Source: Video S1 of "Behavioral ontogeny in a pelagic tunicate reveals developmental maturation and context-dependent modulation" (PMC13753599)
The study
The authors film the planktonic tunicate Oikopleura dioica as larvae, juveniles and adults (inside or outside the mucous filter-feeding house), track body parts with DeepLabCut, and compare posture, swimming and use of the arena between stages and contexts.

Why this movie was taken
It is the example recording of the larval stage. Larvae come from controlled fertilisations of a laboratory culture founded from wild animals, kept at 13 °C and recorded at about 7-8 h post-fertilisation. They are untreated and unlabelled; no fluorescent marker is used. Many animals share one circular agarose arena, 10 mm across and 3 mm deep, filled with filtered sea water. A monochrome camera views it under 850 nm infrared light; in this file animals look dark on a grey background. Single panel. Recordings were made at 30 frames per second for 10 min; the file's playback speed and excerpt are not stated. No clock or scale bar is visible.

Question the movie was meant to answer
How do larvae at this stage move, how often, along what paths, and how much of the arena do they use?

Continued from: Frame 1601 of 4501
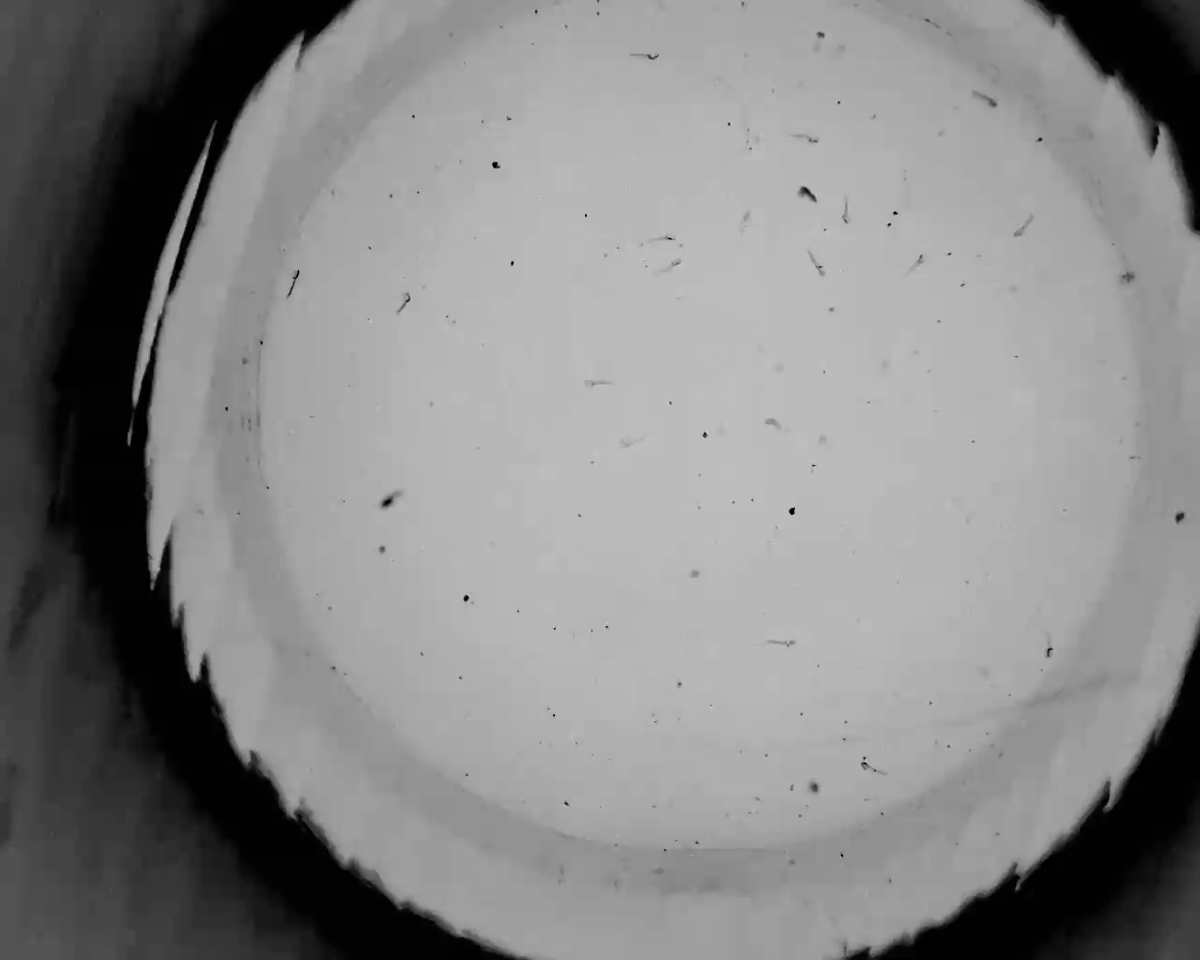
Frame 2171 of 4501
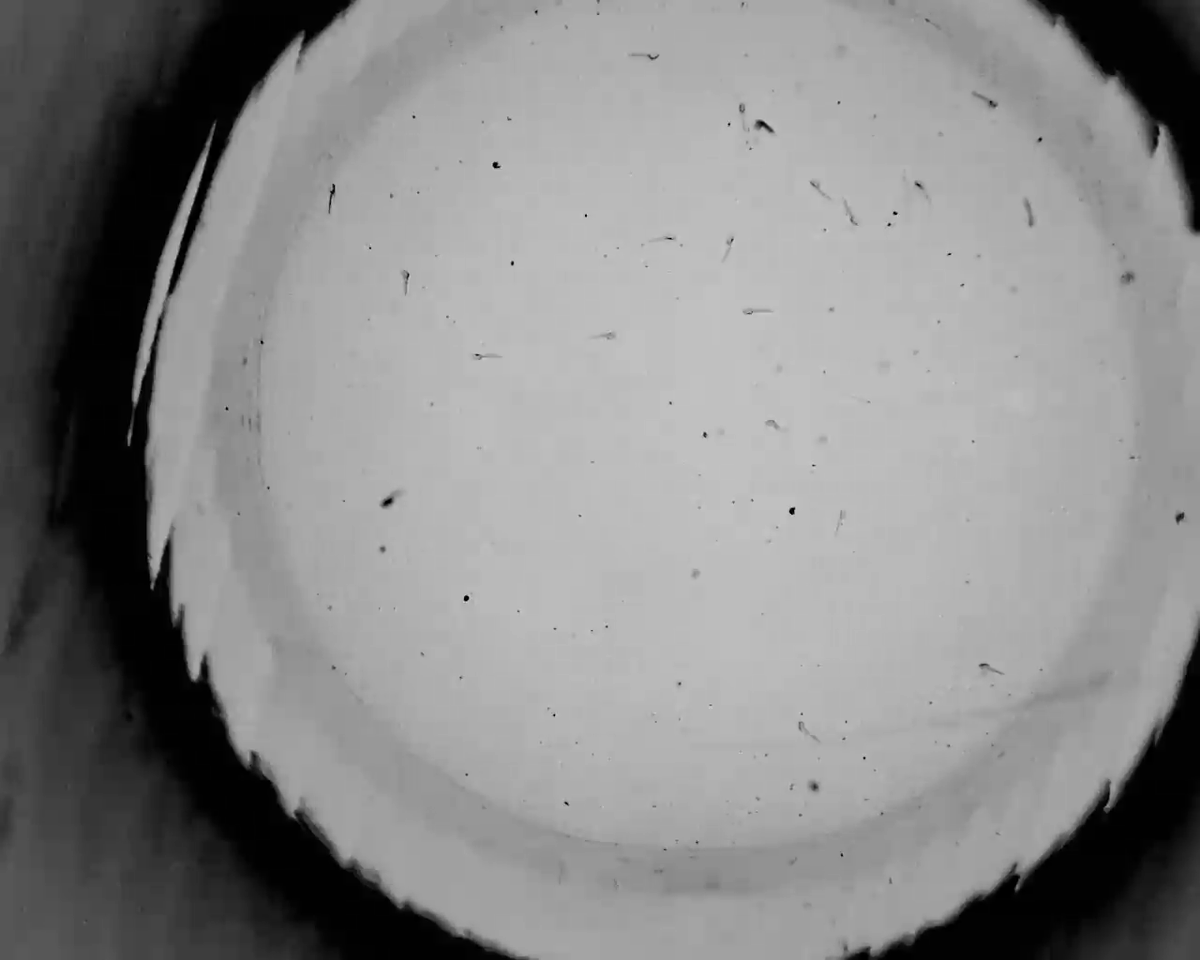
The larvae keep alternating brief swims with long rests on individual rhythms. In the left-hand pair, the larva nearer the wall curls, then moves about three body lengths; its neighbour turns and shifts less than a length about 170 frames later, some 350 after its own previous bout. The two periods differ, so the pair drifts in and out of step. The lower-right pair also moves separately, the lower larva first and the upper about 100 frames later, each around 500 frames after its last bout.

Bout output varies: the lower-centre larva rests about 510 frames, then swims nearly five body lengths upward. A central larva turns, holds its new pose for more than 450 frames, then swims two to three lengths. The upper-right larva sweeps most of the way round a small circle and stops close to its starting point, so net displacement can badly understate how much a larva swam. Headings differ between animals. The two near the upper wall stay still.

The compact dark body keeps climbing evenly, and a second drifting body slides out over the upper wall; both fit slow flow. The lower-left arena remains almost unused.

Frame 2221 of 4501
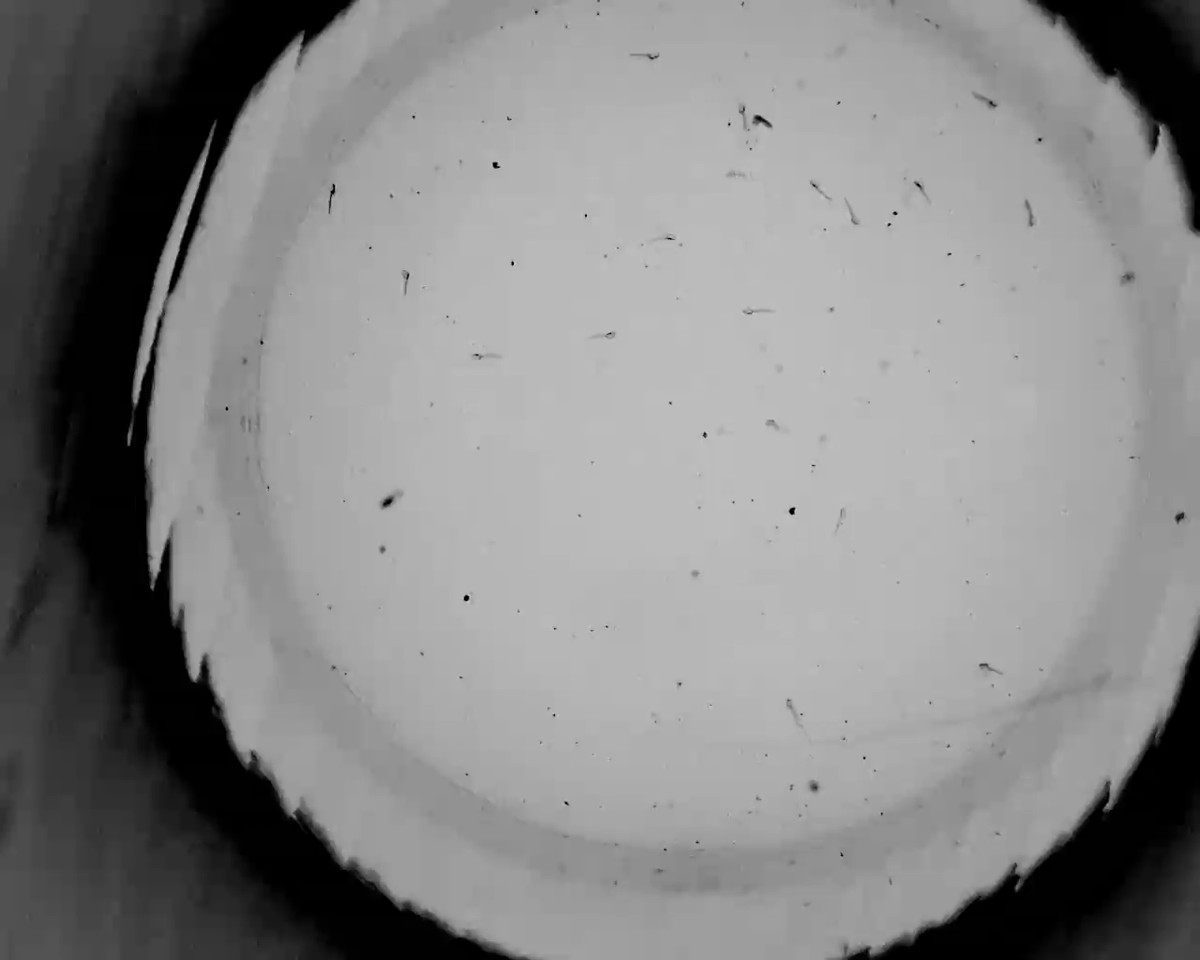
Most larvae are resting, but two fire bouts. In the upper centre, one larva rests for the first 15-20 frames, then bends and swims. It travels first toward the right, then curves upward and back leftward, so its path is about twice as long as the two to three body lengths it gains toward the upper wall. It blurs on the way, probably through motion and a change of depth, and is still moving as the interval ends. A single bout can therefore change heading by more than a right angle.

Within the last 8 or so frames, the lower of the lower-right pair curls, then starts forward trunk-first. That direction fits propulsion by the tail muscles better than drift, and the curl suggests that a strong bend comes at the start of the bout. This larva's last bout was about 480 frames ago, in line with its earlier intervals.

The two animals are far apart, start about 25 frames apart, and have close neighbours that stay still, including the lower larva's partner. This again favours separate motor drive over a shared cue. The compact dark body creeps only slightly beside a resting larva that shows no matching swim, still consistent with passive drift.

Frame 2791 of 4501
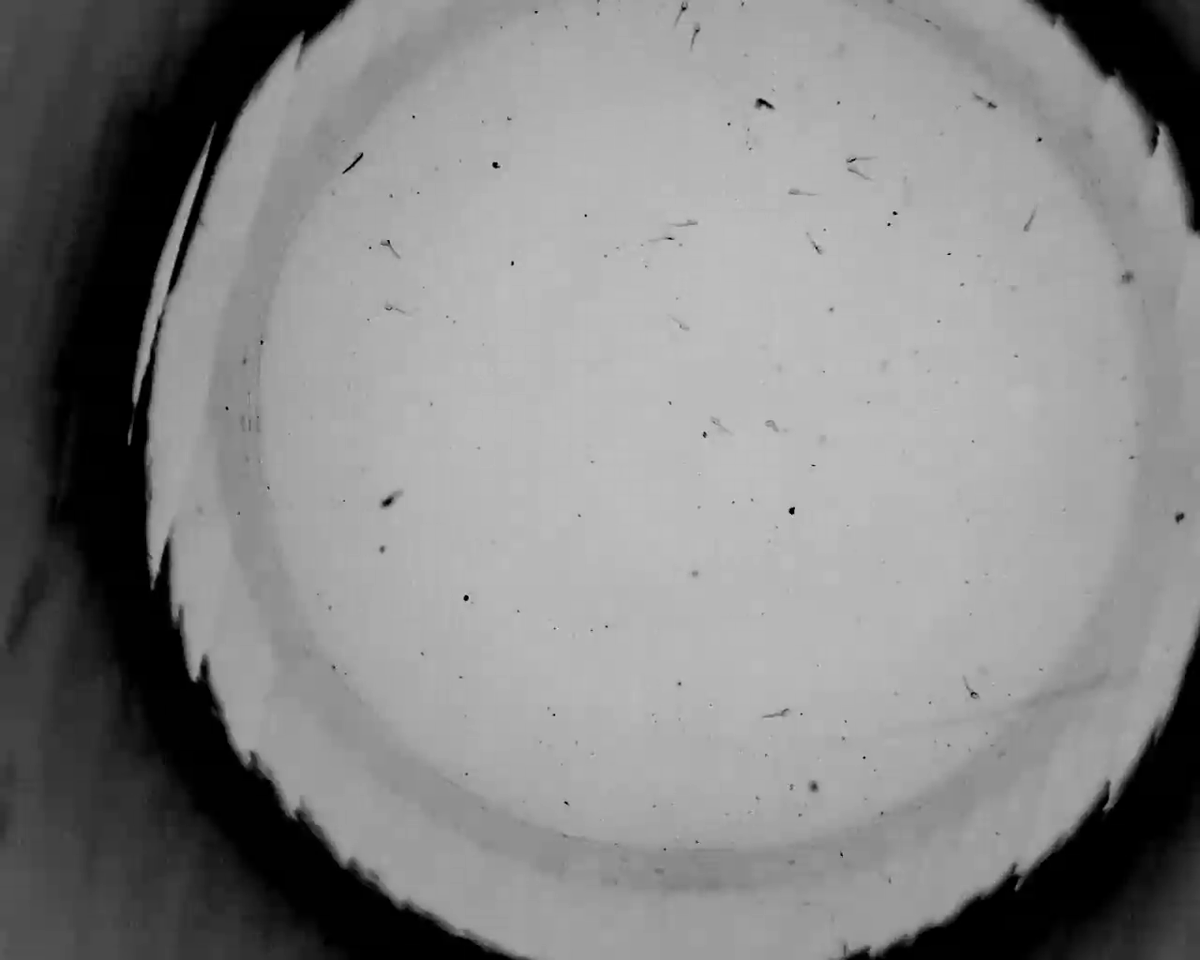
The larvae keep firing separate bouts, each followed by a held pose. A larva left of centre travels three to four body lengths toward the left-hand group, then rests for some 485 frames. Three others start within about 20 frames of it: a central larva, the left-hand larva, and one long still near the upper wall, whose earlier stillness was therefore rest, not inability. A second loose group of starts comes some 300 frames later, including a lower-central larva that swims about five lengths up and leftward and the larva beside the compact dark body, which swims to the upper wall. For the larvae with known rhythms these starts fall at their usual intervals, so chance overlap of independent periods is enough to explain both groups.

The upper-right larva swims a full circle about one body length across and ends where it began. The upper lower-right larva curls and loops to a reversed heading about 50 frames earlier; the two are not synchronous. The darker left-wall larva shifts, then gradually lengthens in view, consistent with slow tilting after a bout.

The lower left stays nearly unused. The compact body climbs only slightly, still fitting drift.

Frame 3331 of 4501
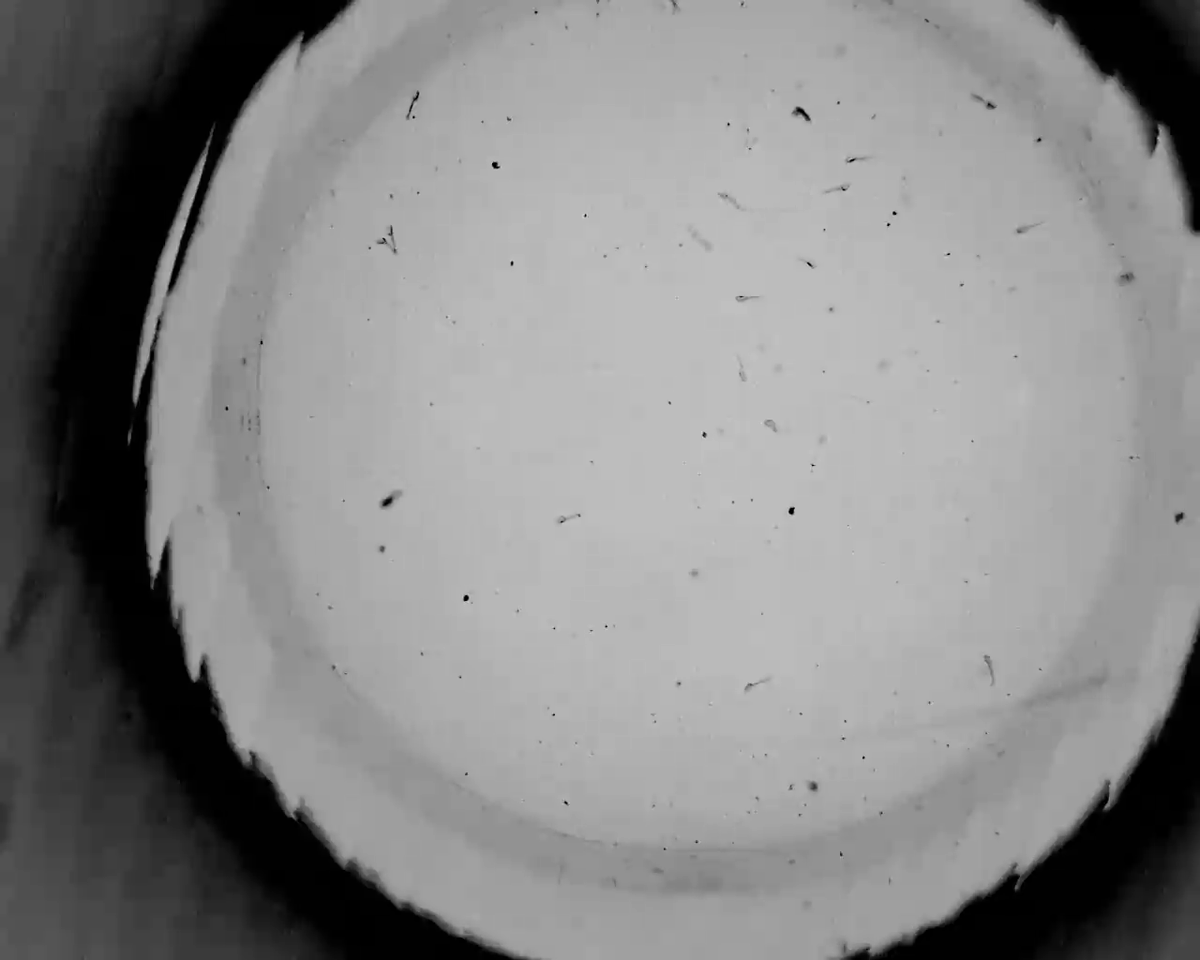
Larvae go on alternating brief swims with long holds at their own intervals. The lower of the left-hand pair swims about two body lengths early on to lie across its neighbour, and the two stay crossed for some 480 frames; the neighbour turns in place midway, at its usual interval, without the other leaving. The dark left-wall larva rests, then moves about three lengths, turns steeply and holds.

The central larva that came from the lower centre rests about 350 frames here, then swims some six lengths down and leftward in a single bout of roughly 25 frames, blurred in motion and sharp once it stops. Its successive bouts have each turned the same way, so it is working round a large loop that now brings it toward the little-used lower left.

The lower-right and upper-right larvae start within about 10 frames of each other and the left-wall larva follows at least 20 frames later. Each fires at its own expected time, so coincidence explains this better than a shared cue. The upper-right larva again swims a tight circle. Later changes among the central larvae are staggered, though identities there are uncertain.

The compact dark body now glides evenly sideways instead of climbing, consistent with slow circulating water.

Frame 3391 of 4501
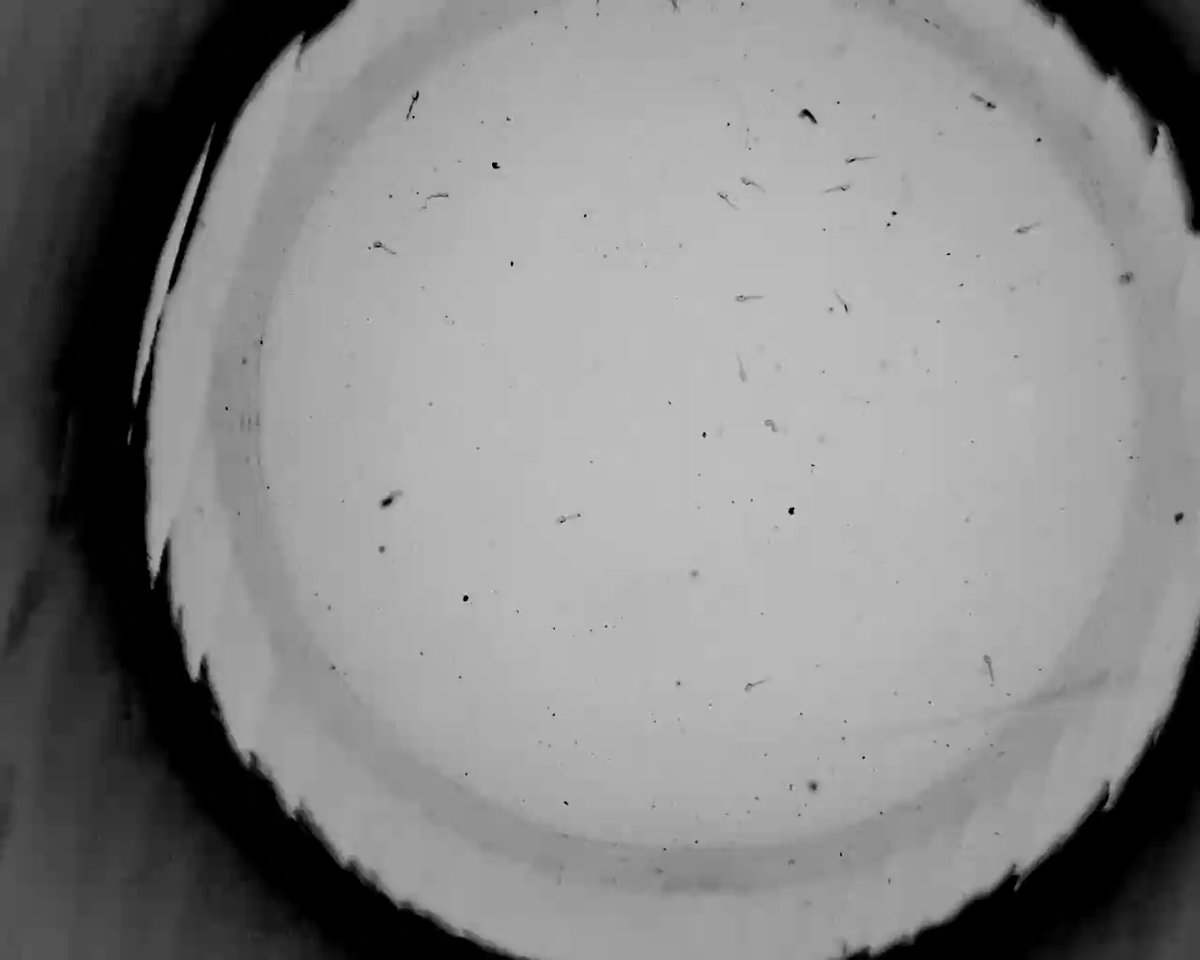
Most larvae rest while three fire brief bouts. A blurred central larva travels right, turns upward, then veers back left over about 30 frames, sharpening as it stops. That curved path and change of depth fit active swimming, probably with uneven drive to the two sides of the tail, although a tilted heading could contribute. It then holds its pose for the remaining 30 or so frames.

To its right, another larva rests for under 10 frames, then moves about two body lengths down and rightward in the next 25 and stops. These bouts overlap in time but head in different directions while close neighbours stay still, so each animal's own motor circuit remains the simpler explanation, with a shared local cue possible.

The crossed left-hand pair separates only in the last 10 frames, when the larva that had swum there leaves upward and to the right. Its neighbour keeps its place and pose, so this is one animal's bout. It comes about 560 frames after that larva's previous swim, close to the roughly 540-frame rests it took before, so neither contact nor its neighbour need have triggered it. The compact dark body only creeps slightly, still consistent with drift.

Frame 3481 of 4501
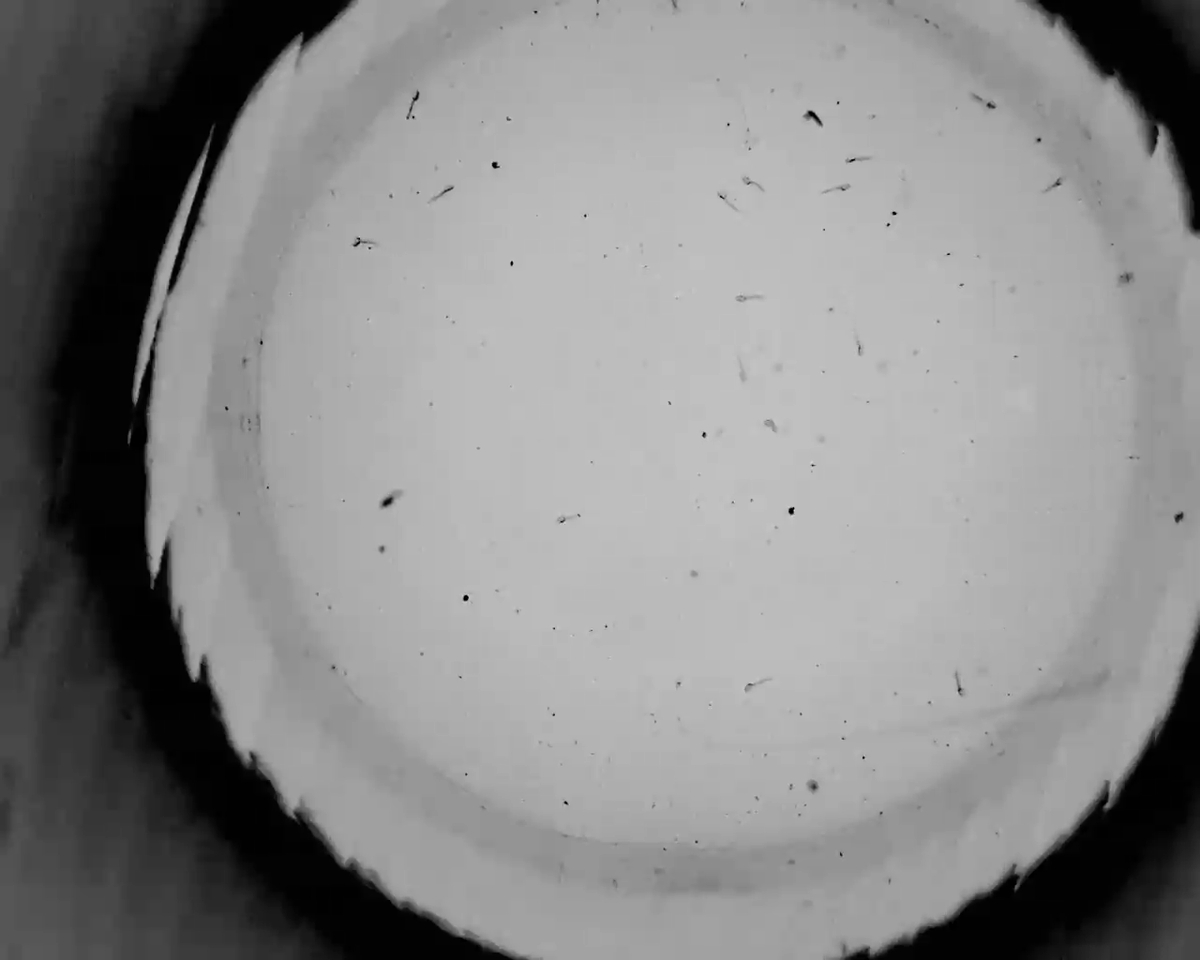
Two bouts show a strong tail bend at their start: the upper-right larva curls into a C within about 20 frames, then swims some two body lengths nearer the wall. The lower-right larva holds still for about 30 frames, curls almost on the spot, then swings round leftward and down in a tight arc over the next 25, ending straight and facing nearly the opposite way. A one-sided contraction of the tail muscles bending the notochord probably starts the turn, with alternating strokes then carrying the larva along; views this sparse cannot show the beat, and tilting could exaggerate the curl.

These two bouts begin about 15 frames apart, but each comes roughly 500-530 frames after that larva's last one, as its own rhythm predicts. The pair are unequal in travel: the same kind of bout yields a straight run in one and a loop in the other.

A right-central larva stays put for 30 frames, then travels one to two body lengths downward and rests. The separated left-hand larvae also act apart: one straightens as its earlier bout ends, the other shifts leftward in the last 40 frames, about 400 after its own previous turn. Most others rest, and the compact dark body only creeps and tilts.

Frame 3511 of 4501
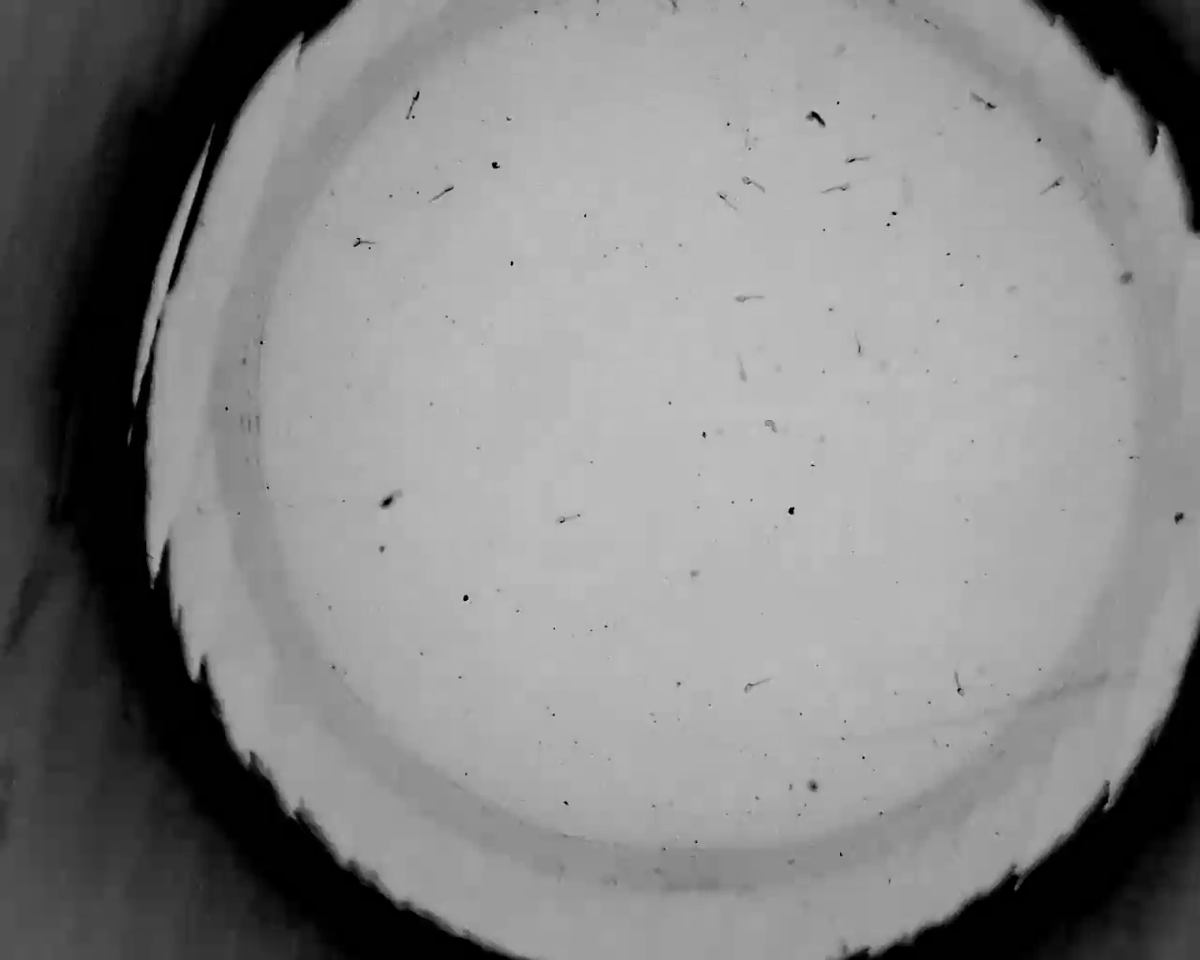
Nearly all the larvae are now resting, so this is another short gap in motor output like the one around frame 1021. The larvae that swam or curled just before, including the upper-right, right-central and separated left-hand animals, stay where their last bouts left them. Their trunk-tail angles hardly change. The lower-right larva may flex or tilt very slightly, but it does not travel.

This supports brief trains of tail contraction that stop completely, with the resting tail angle held, probably passively by the notochord and surrounding tissue rather than by continued muscle drive. A shared pause does not require coordination: if each larva fires rarely and independently, 30 frames with no clear bout should occur by chance. Very weak strokes, or beats that fell between the sampled views and left no net movement, cannot be excluded.

The compact dark body shifts only a fraction of its length, still fitting drift.

